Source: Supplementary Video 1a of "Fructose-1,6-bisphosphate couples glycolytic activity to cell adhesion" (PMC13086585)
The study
The authors use human U-2 OS sarcoma cells in culture to look for factors that regulate focal adhesions, the structures that attach a cell to the extracellular matrix. They knock down individual proteins with siRNA, including enzymes of glycolysis, and examine adhesions and cell shape.

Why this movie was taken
It is the control for a paired movie (1b) of cells depleted of the glycolytic enzyme phosphofructokinase (PFK). Cells stably express eGFP–paxillin, a focal adhesion marker, and received scrambled siRNA (siCtrl). They were seeded on Geltrex-coated glass 4 h before the experiment and filmed live by TIRF microscopy, which shows only fluorescence close to the glass, at 37 °C. Single panel, shown in inverted grey: darker means more eGFP–paxillin signal. One image every 2 min for 4 h; the printed clock runs from 0 to 240 min. A scale bar is drawn, but its length is not given for the movie.

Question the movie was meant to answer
How do paxillin-labelled adhesions behave over time in control-treated cells, as a baseline for comparison with PFK-depleted cells?

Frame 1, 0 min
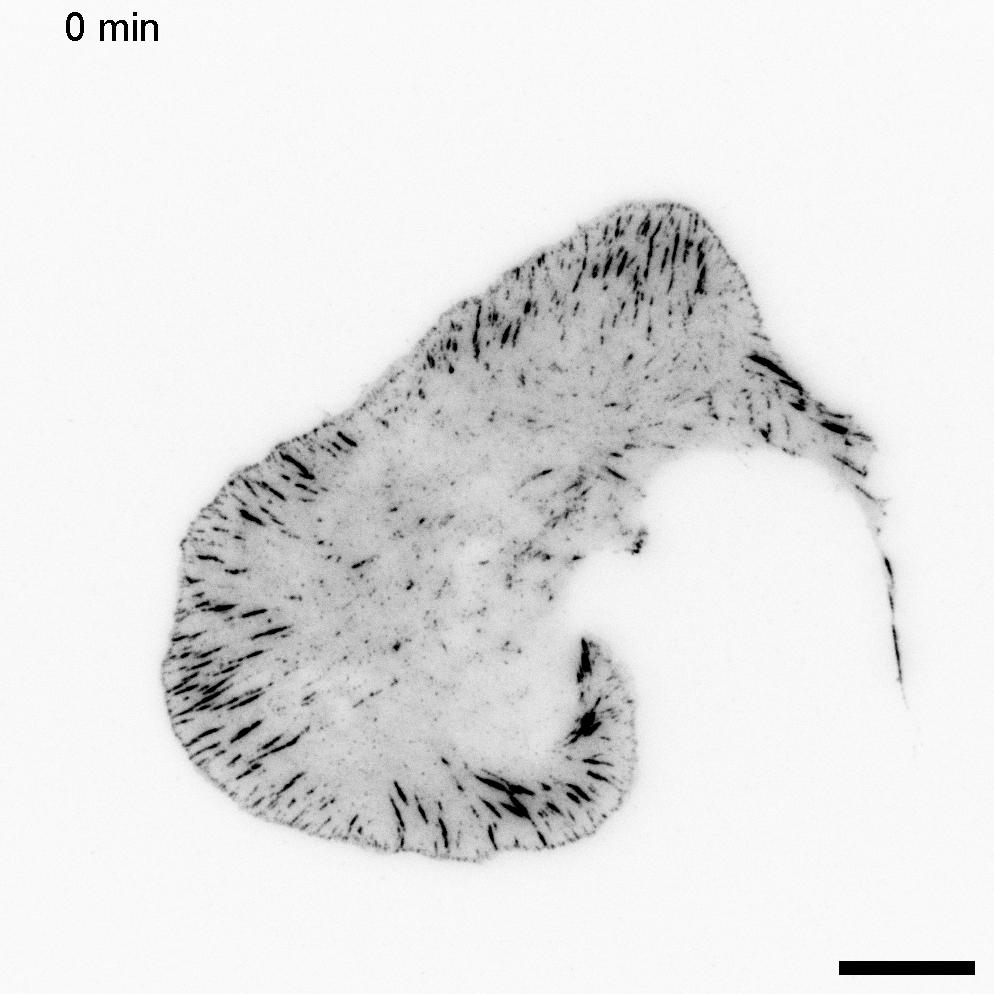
This is a single U-2 OS cell gripping Geltrex, a basement-membrane gel rich in laminin and collagen IV, through integrins. Paxillin is a scaffold protein recruited to the cytoplasmic side of clustered integrins, so eGFP–paxillin marks where the cell is attached, and the haze between adhesions is probably mostly unbound paxillin near the membrane. In migrating cells generally, actin polymerisation pushes the edge out over small nascent adhesions. Most of these dissolve within minutes, while those that engage actomyosin grow and elongate along the pull, and adhesions must later disassemble for the cell to move. This control asks how that cycle runs with PFK, and so glycolysis, left intact.

The cell is already well spread and asymmetric. Its long convex margin carries a rim of fine paxillin dots, probably nascent adhesions, backed by elongated plaques pointing roughly inward, as expected if contractile actin bundles pull on them. Smaller adhesions are scattered under the cell body. The concave margin has few large adhesions along its smooth arcs, and heavy plaques near its ends suggest tension carried between anchored corners. One corner tapers into a thin, paxillin-rich strand, probably a tail or retraction fibre. The convex side therefore looks like the front, but one frame cannot show direction or turnover.

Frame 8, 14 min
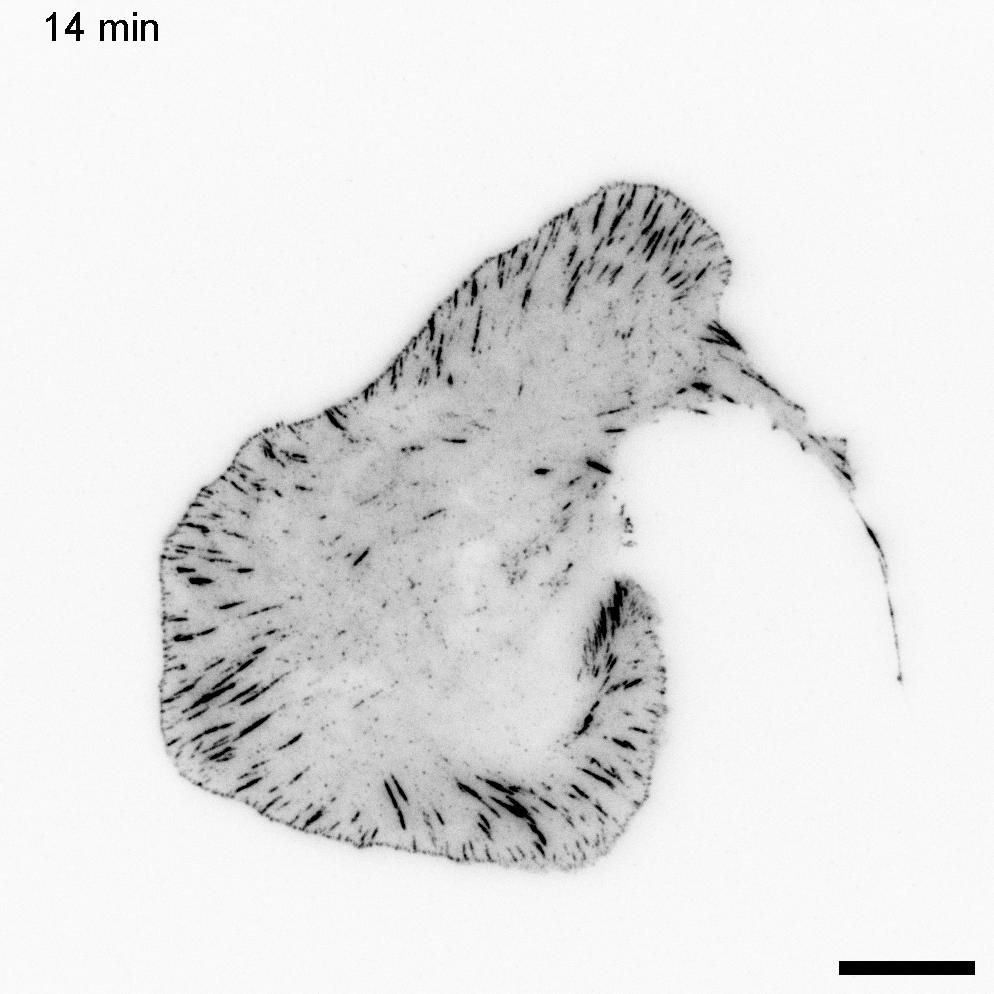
The cell is protruding at several edges while drawing in its tail side. The convex margin pushes outward at the upper lobe and along the upper part of its far flank, supporting the earlier guess that this is a front, although the stretch between them lags. The hooked lobe also extends, and plaques multiply behind its tip, so that corner is an active protrusion as well as an anchor. Actin polymerisation probably drives these advances, with paxillin joining new adhesions that mature under tension.

On the tail side, the neck narrows and its heavy plaques shift steadily toward the body while thinning. This fits adhesions sliding under actomyosin pull, losing paxillin at their outer ends and gaining it at their inner ends, but replacement by new adhesions could look similar. The distal strand still holds. Beneath the body and neck, many small adhesions vanish while a few strengthen, including one at the concave margin. Adhesion turnover is therefore already evident within minutes in this control.

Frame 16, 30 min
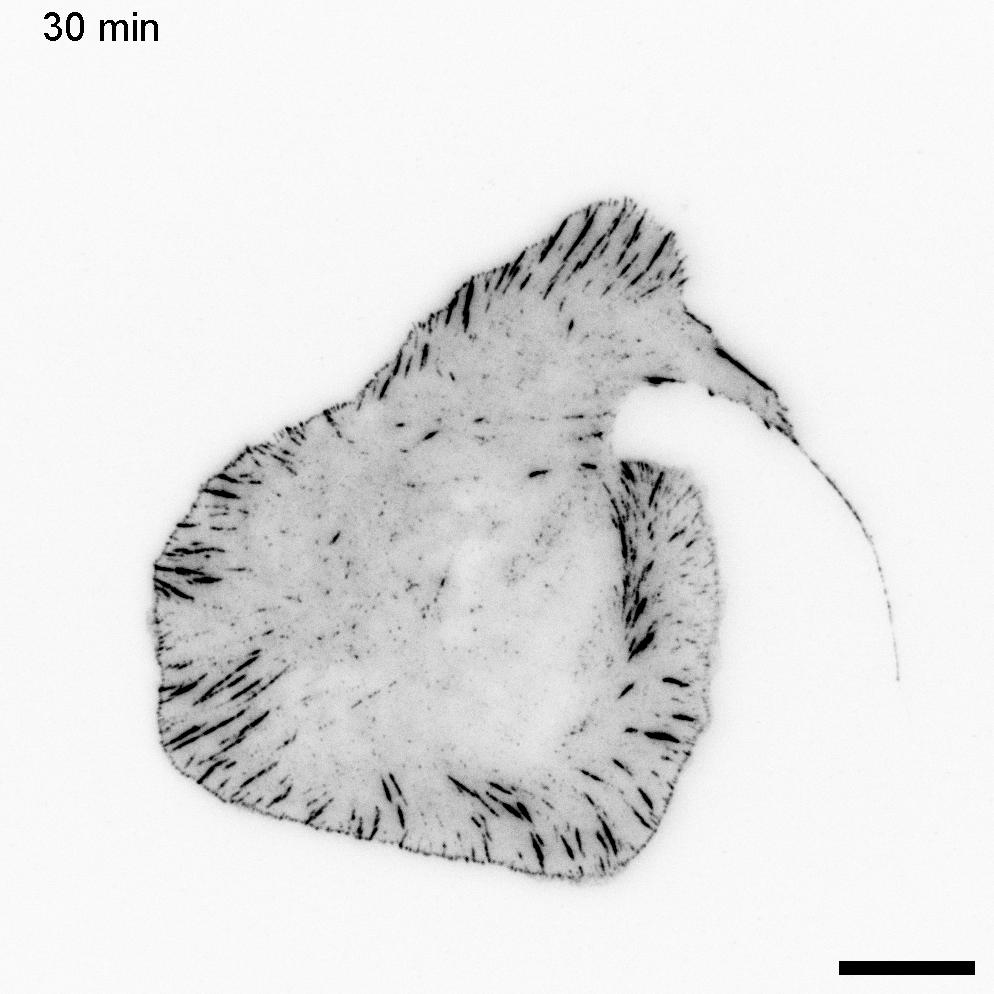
The cell is shifting its protrusive activity toward the hooked lobe, which advances along the concave margin until its tip meets the bay's inner corner by about 26–28 min. It also widens outward, with fine new paxillin adhesions filling the advancing zone, as expected if branched actin is driving a lamellipodium. Behind them, plaques condense by 22–24 min into a heavy band along the lobe's inner side, then spread apart; the band probably anchors contractile actin at the lobe's base.

The upper lobe instead stalls and draws back on its tail-facing side. Its many short adhesions give way to fewer, longer ones, and its rim turns jagged between them, suggesting weaker protrusion and sustained actomyosin pull. The earlier idea of the convex side as the front therefore needs revising: polarity is being redistributed. The neck shortens as its distal patch collapses, and plaques along its outer edge consolidate into one long adhesion. The strand has thinned and lost paxillin, but its tip still holds.

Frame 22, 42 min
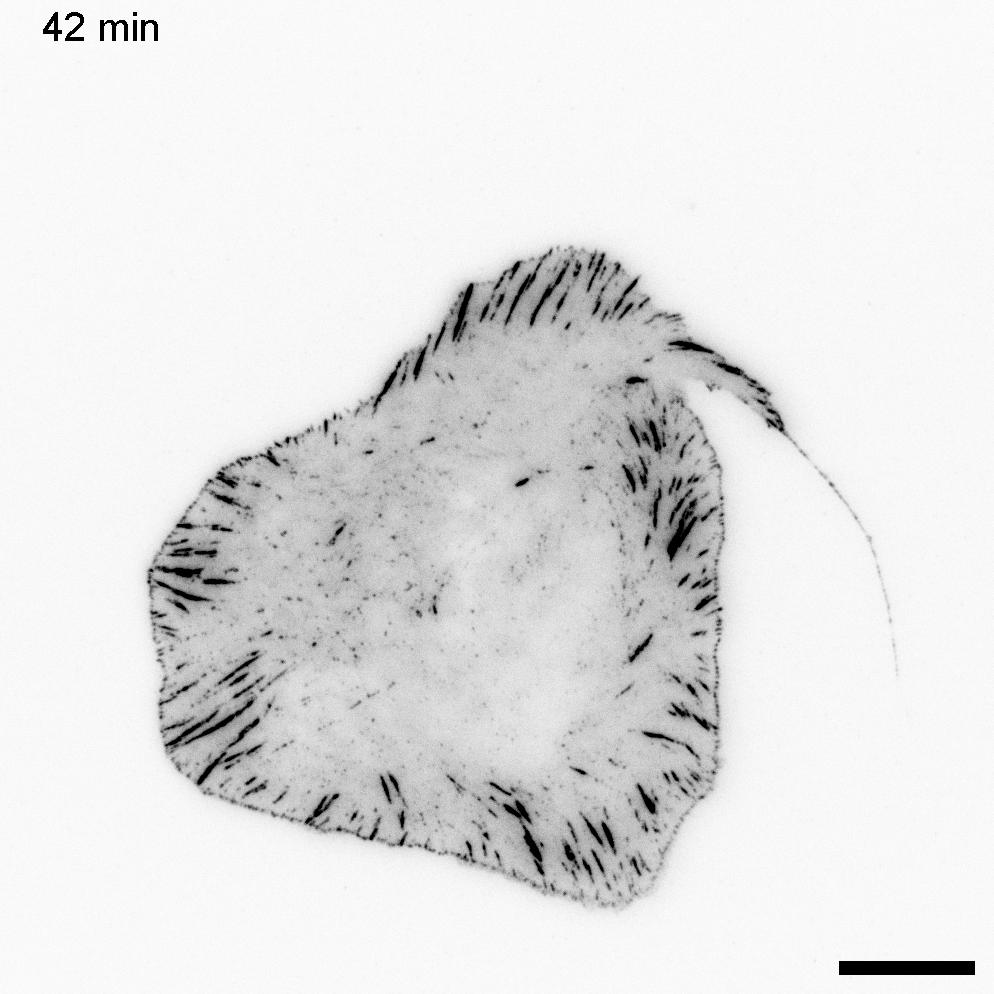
The cell is closing its concave bay by protruding from the hooked lobe, while continuing to pull in the upper lobe and neck. The lobe's leading edge sweeps into the bay mainly after 34 min, leaving only a narrow cleft beneath the neck by 42 min.

Adhesions turn over behind this advance. The heavy band at the lobe's base largely disassembles, while fine paxillin adhesions farther out give way to thick plaques nearer the new edge. This suggests that traction sites are renewed as the front moves, probably through maturation under actomyosin tension. The thin adhesions lining the old bay also fade, as expected once that edge no longer bears load.

The upper lobe retracts although it keeps long, aligned plaques, so large adhesions do not prevent withdrawal; they probably slide or remodel under pull. The neck narrows and its long outer adhesion breaks up into shorter plaques, yet the strand still holds.

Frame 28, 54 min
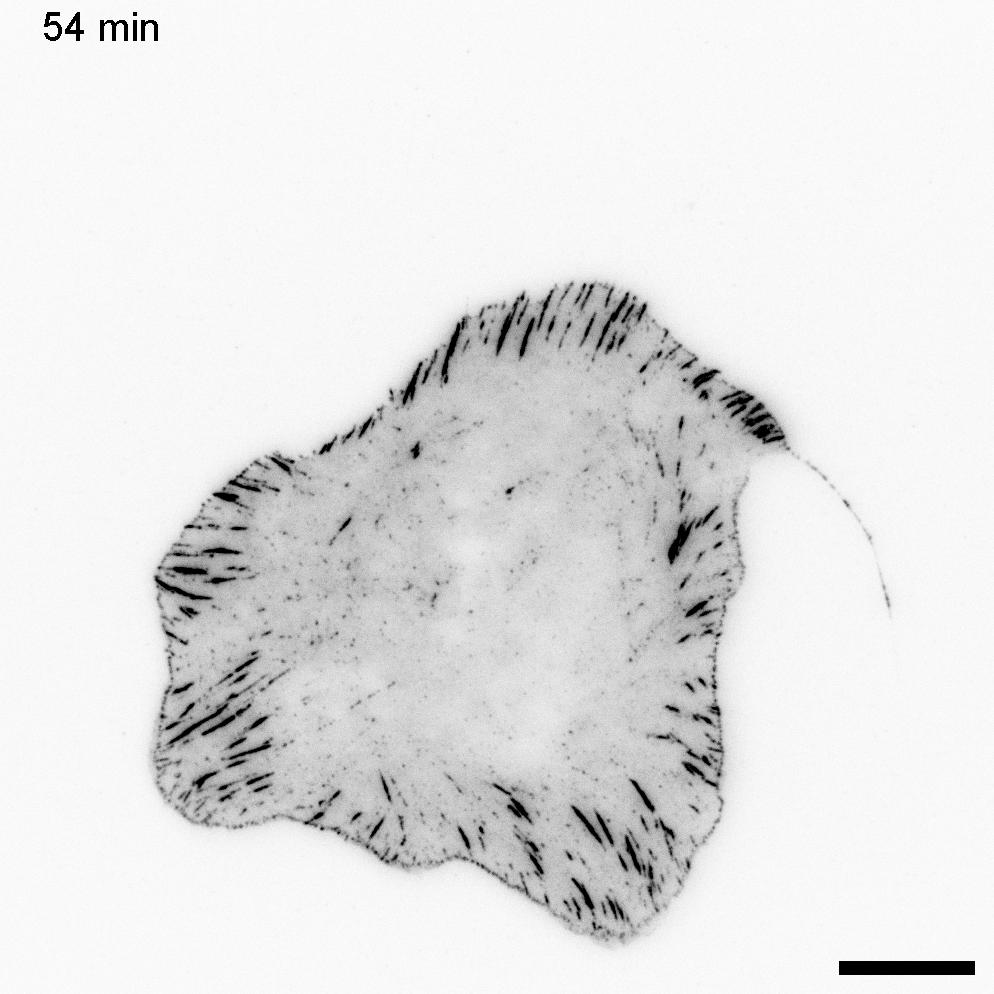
The cell completes the closure of its concave bay and absorbs the neck into a continuous margin. The cleft fills from its inner end outward, mostly by 46–48 min, so protrusion is enough to explain it and no membrane fusion is needed. Along the former neck, the long adhesions lying parallel to its axis give way to short plaques set across the edge. Tension there has probably turned from along the neck to inward toward the new lamella, with adhesions rebuilt along the new pull.

Behind the closed cleft, most of the lobe's dense adhesions disassemble into sparse rows, while one heavy plaque stays nearly fixed, so neighbouring adhesions have very different lifetimes. The upper lobe keeps retracting with its aligned plaques, and the flank beside it is drawn in too. Opposite, the lower margin bulges at separate points, with fine paxillin dots along the advancing edges, indicating net displacement away from the upper lobe. The strand's distal end fades, through paxillin loss or detachment, but its base remains attached.

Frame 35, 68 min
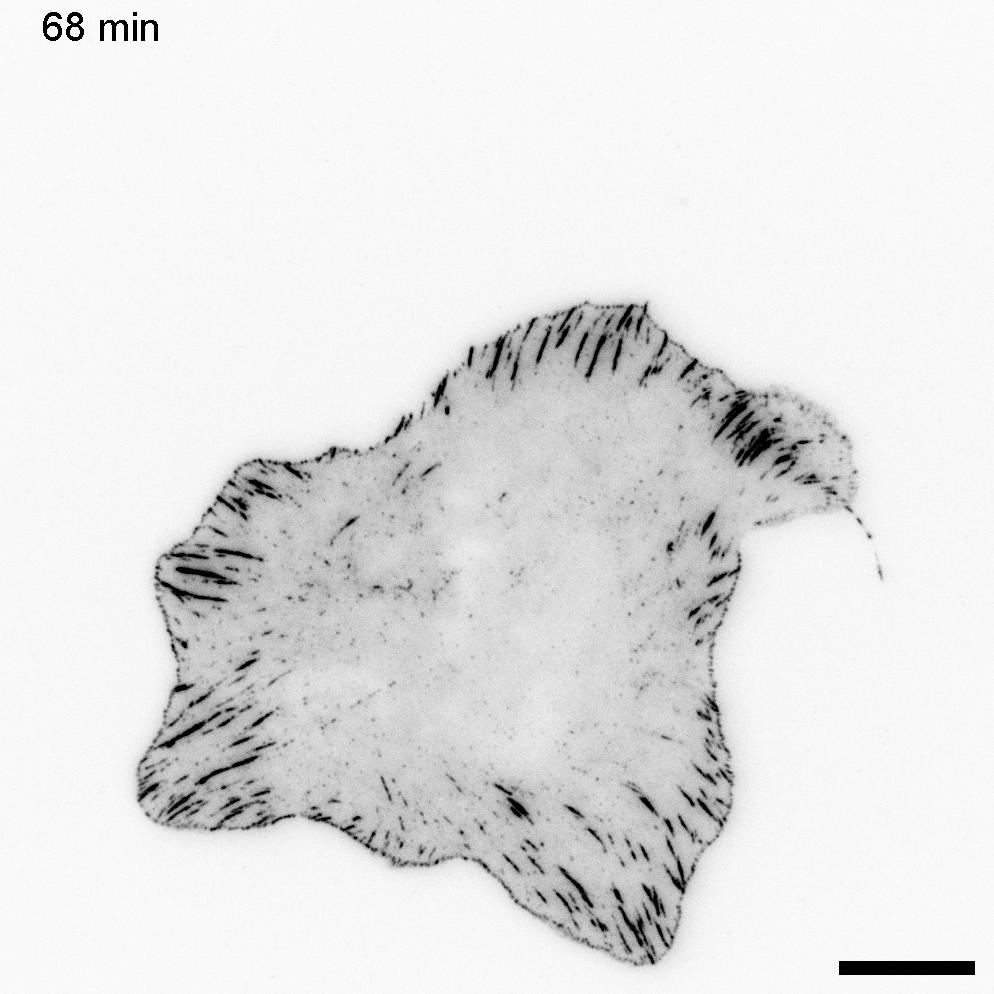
The cell turns its former tail corner into a protrusion, so the earlier reading of this corner as a retracting rear no longer holds. Until about 60 min the corner barely advances while its plaques become denser. By 64 min a thin lamella emerges beyond them, then fans out along the strand, overtaking its base. Rapid, probably branched actin assembly would explain this burst, with fine paxillin adhesions appearing in the new lamella. The old plaques persist as a band behind the edge and may anchor the actin network, though their build-up beforehand does not prove that they trigger protrusion.

Nearby, the heavy plaque that had seemed nearly fixed thins from about 58 min and largely disassembles by 64 min, so its stability was only temporary. The upper lobe continues its slow retraction. At the opposite side, two lower corners extend with aligned adhesions while the flank above them bows inward, consistent with tension between anchored corners. The cell is now protruding in several directions rather than following one stable front–rear axis.

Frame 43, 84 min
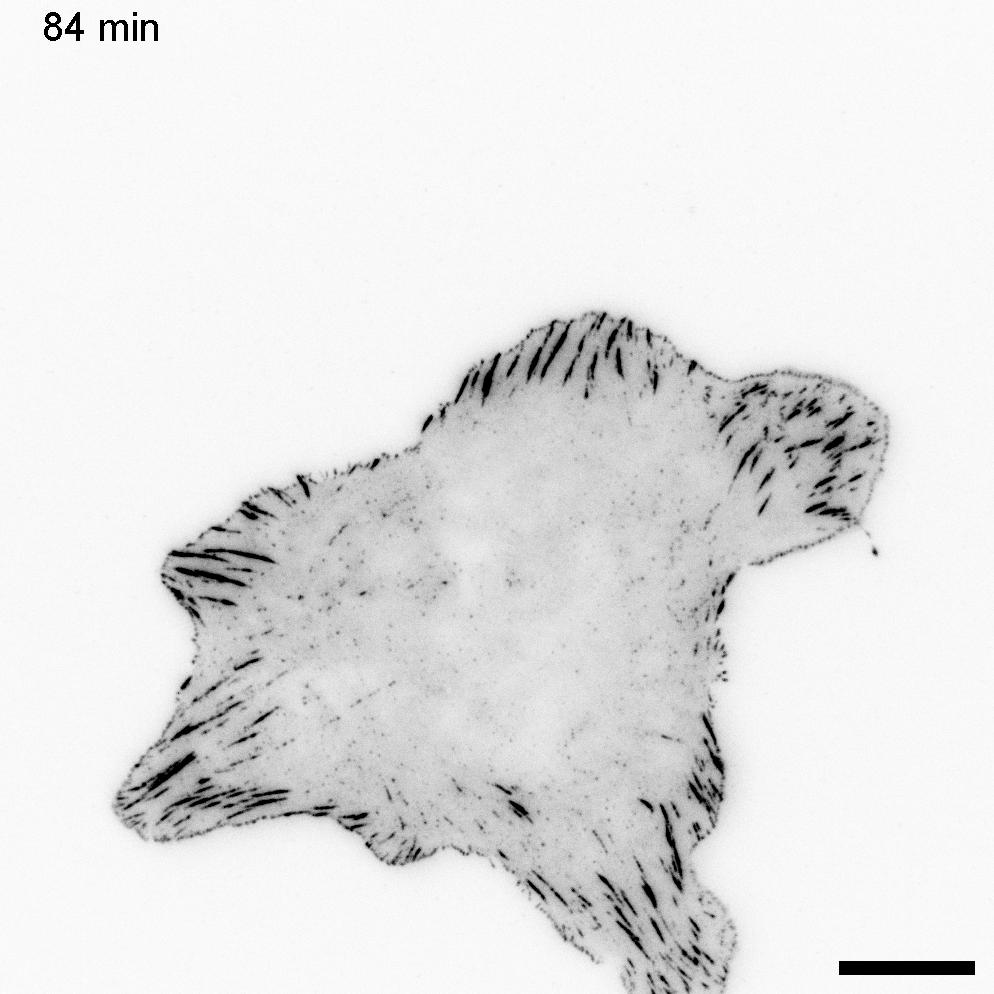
The cell consolidates its former tail corner as a protrusion and starts a second burst at the lower corner nearest it. In the new lamella, fine paxillin dots give way to thick plaques, well established by 76–78 min, while the older band at its base thins and spreads into fewer, longer adhesions. Traction sites have therefore probably moved forward with the edge, so any anchoring role for that band was temporary. The strand shortens to a paxillin-tipped stub, through detachment or adhesion loss.

The lower corner puts out a thin, dotted lamella beyond its plaques by 74 min and extends past the field. As at the tail corner, protrusion starts where large adhesions had gathered, though a shared cause is only a guess. The flank between the two corners draws inward, its adhesions thinning and aligning along the edge. The opposite lower corner also extends while its plaques thicken, and the margins beside it bow inward. The upper lobe and shoulder retract slowly. The cell is becoming more angular, probably under tension between well-anchored corners.

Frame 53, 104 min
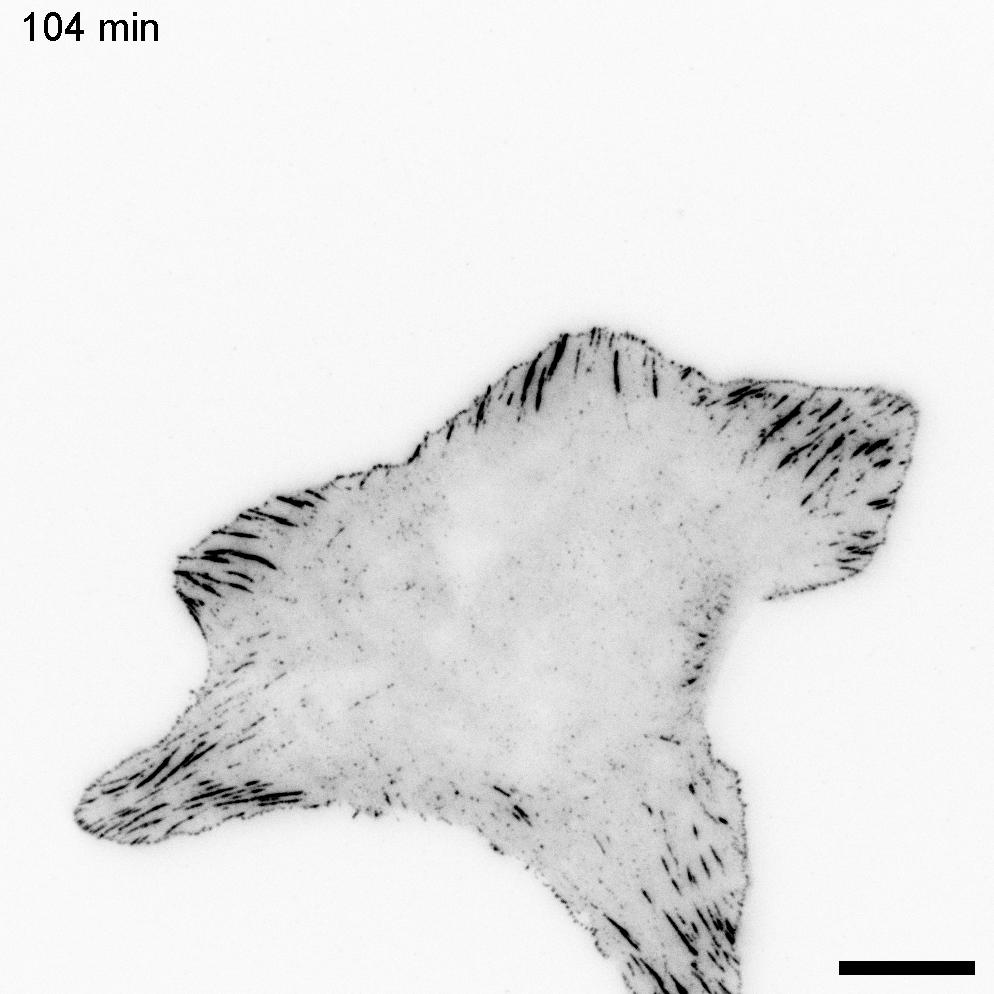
The cell keeps building its former tail corner into a broad, anchored protrusion while the margins between its corners pull in or reorganise. The tail lamella advances outward and into the neighbouring concavity, and its plaques become denser along the outer side. The strand's paxillin-rich tip stays in place until the edge reaches it by about 88–94 min, so its final shortening reflects protrusion over a fixed anchor rather than detachment.

On the adjoining flank, the edge-parallel adhesions thin out, the last going by about 100 min, and from 98–100 min short adhesions appear in a row behind a faint, soft margin. That edge has probably lifted from the glass, beyond TIRF reach, with new attachments forming under load behind it. Below, lamella fills the notch, mostly by 90 min and completely by 100 min. The heavy side plaques behind it lose about half their area by 92–94 min and most of it by 104 min, so they disassemble more slowly than the edge advances.

The opposite lower corner lengthens while the bulge beside it retracts by about 94 min, deepening the arc between them. The upper lobe retreats slowly with fewer plaques, yet one isolated plaque behind the lower margin stays put, so adhesion lifetimes remain strongly local.

